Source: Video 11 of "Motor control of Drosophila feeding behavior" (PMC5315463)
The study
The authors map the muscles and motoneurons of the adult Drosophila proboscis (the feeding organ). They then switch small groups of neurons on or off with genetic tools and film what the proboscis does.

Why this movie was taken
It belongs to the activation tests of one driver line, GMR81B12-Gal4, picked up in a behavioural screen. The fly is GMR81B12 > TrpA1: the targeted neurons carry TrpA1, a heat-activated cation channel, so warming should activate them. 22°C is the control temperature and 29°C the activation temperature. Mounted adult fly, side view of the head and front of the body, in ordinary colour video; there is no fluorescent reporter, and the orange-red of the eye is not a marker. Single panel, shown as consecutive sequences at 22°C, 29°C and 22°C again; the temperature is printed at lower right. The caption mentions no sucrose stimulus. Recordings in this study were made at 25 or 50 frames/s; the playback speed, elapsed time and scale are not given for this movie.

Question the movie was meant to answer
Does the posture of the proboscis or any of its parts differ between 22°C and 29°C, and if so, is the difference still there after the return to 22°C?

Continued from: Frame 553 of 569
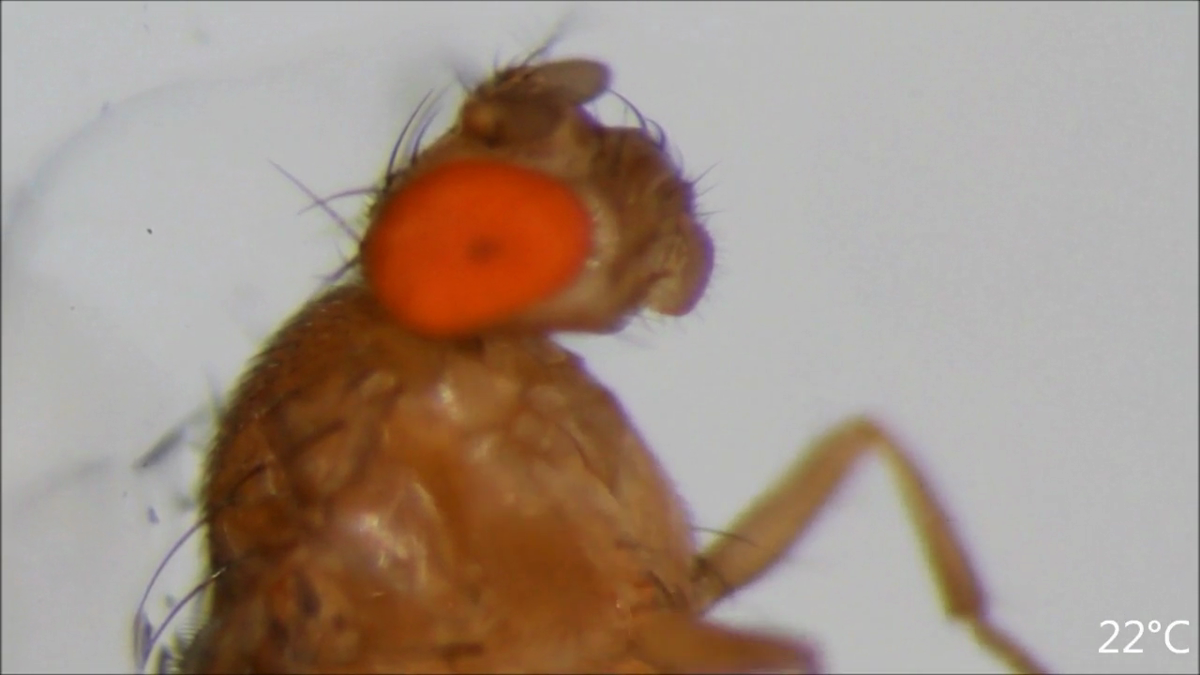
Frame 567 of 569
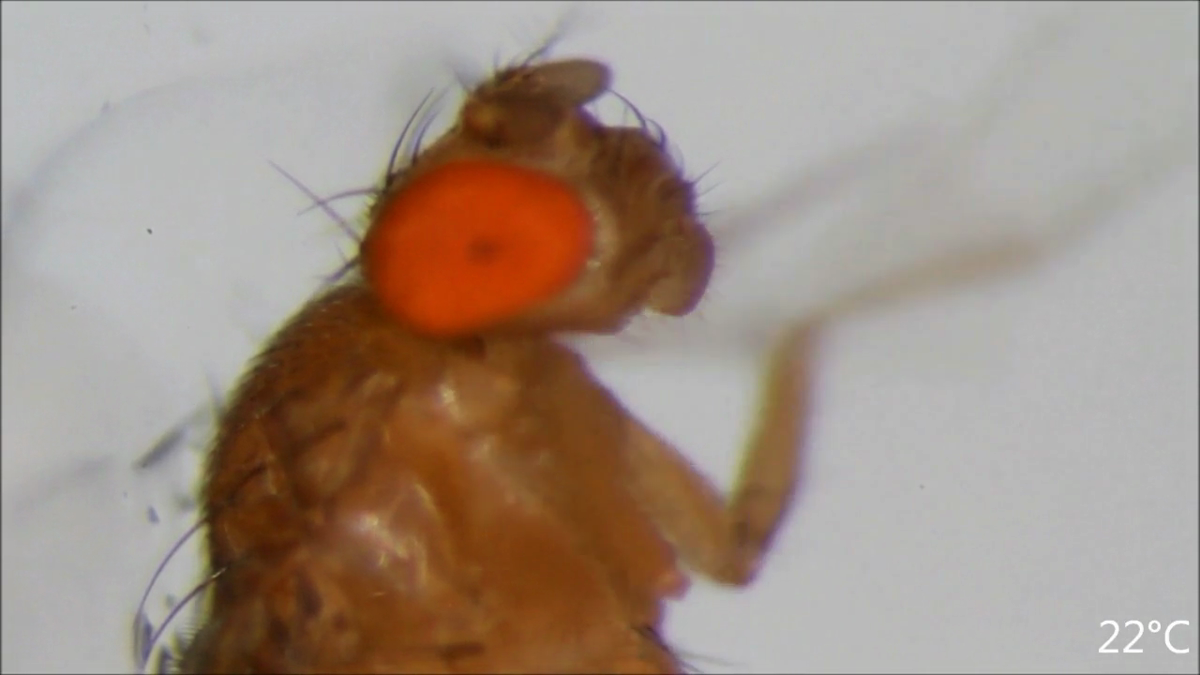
The fly ends the second 22°C period still moving its legs vigorously with its proboscis folded, so the refolding lasts to the close of the recording. The held foreleg is released quickly at the coxa-trochanter joint: its femur swings up and back against the coxa, carrying the knee beneath the chin. The knee angle differs little before and after this stroke, so trochanter muscles probably do most of the work, while the tibia and tarsus are carried from pointing down to reaching forward.

After a brief hold, the coxa swings forward off the thorax and the knee opens, probably through coxal muscles and tibial extensors. Joint motion is therefore staged rather than simultaneous. Other fast limbs cross beneath the chin and in front of the labellum; the faint streak beside it is a moving leg, not an extending proboscis.

The labellum stays tucked and the head still, again separating leg motor activity from the mouthpart displacement seen at 29°C.

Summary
The proboscis has serial segments (rostrum, haustellum, labellum) moved by motoneurons in the subesophageal zone. TrpA1 should depolarise the GMR81B12 neurons when warm. In the first 22°C sequence (frames 92–240) the labellum stays tucked against the lower face while the legs cycle vigorously and limbs repeatedly cross the eye, perhaps in head grooming; leg activity does not visibly recruit the feeding muscles. Throughout the 29°C sequence (241–428), the labellum stands forward of the face by roughly a fifth to a quarter of the eye's length, on a pale stretch of mouthpart, without full extension or clear spreading of its pads. Two brief downward displacements (269–275, 407–410) interrupt the pose but do not refold it. It persists when the legs drop away, so proboscis muscles or elastic joints support it. Sustained drive to a limited muscle group is the likely cause. Back at 22°C (429–569) the labellum is tucked again, probably through elastic recoil or retractor tone once TrpA1 drive falls. Elapsed times are unknown, and cuts hide both transitions.

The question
The movie answers this clearly for posture, but only partly for cause. The labellum and the mouthpart just behind it are displaced forward at 29°C (241, 337, 397), compared with the folded state before (93, 171). The difference is gone after the return to 22°C (433, 493, 567). Head angle cannot explain it: with the head equally lowered, the labellum is folded at 146 and forward at 251. The face profile keeps its shape and the rostrum shows no obvious swing, so labellar extension is the best description, with slight haustellum unfolding possible. Other work finds GMR81B12 in motoneuron 6, whose activation extends the labellum, in motoneuron 10, and variably in motoneuron 1 (PMC7316511). In the study's companion movie of the same driver activated by light, the labellum also moves forward, then refolds within a few frames of the return to control light. That argues against heat alone, but this movie has one fly and no TrpA1-free control, and shows no muscle.

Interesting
First, the labellum was twice displaced downward as a leg moved nearby (269, 407), then rose again, the second time not quite to its earlier height. Activated muscle may act like a spring, or the joint may be elastic. I am confident of the events, but not of contact or mechanism. Calibrated probe deflections at both temperatures, with muscle calcium imaging, would test this.

Second, a backward head tilt developed at 29°C (about 275–337) and persisted, slightly larger, at 22°C (429–567). Neck posture may have its own stable set point, independent of this activation. I am confident of the persistence, less so of the independence. Repeated temperature cycles with head-angle tracking, including flies without TrpA1, would test it.

Third, a foreleg femur overlapped or lay close to the labellum at 22°C (120, 166) without visible extension. Some labellar mechanosensory neurons respond to labellum displacement and feed onto feeding motor circuits (PMC9882754), so self-contact may be filtered out, or simply be an inadequate stimulus; contact itself is uncertain. Filming from two angles, then comparing the fly's own leg with a passive probe while imaging those neurons, would distinguish these.

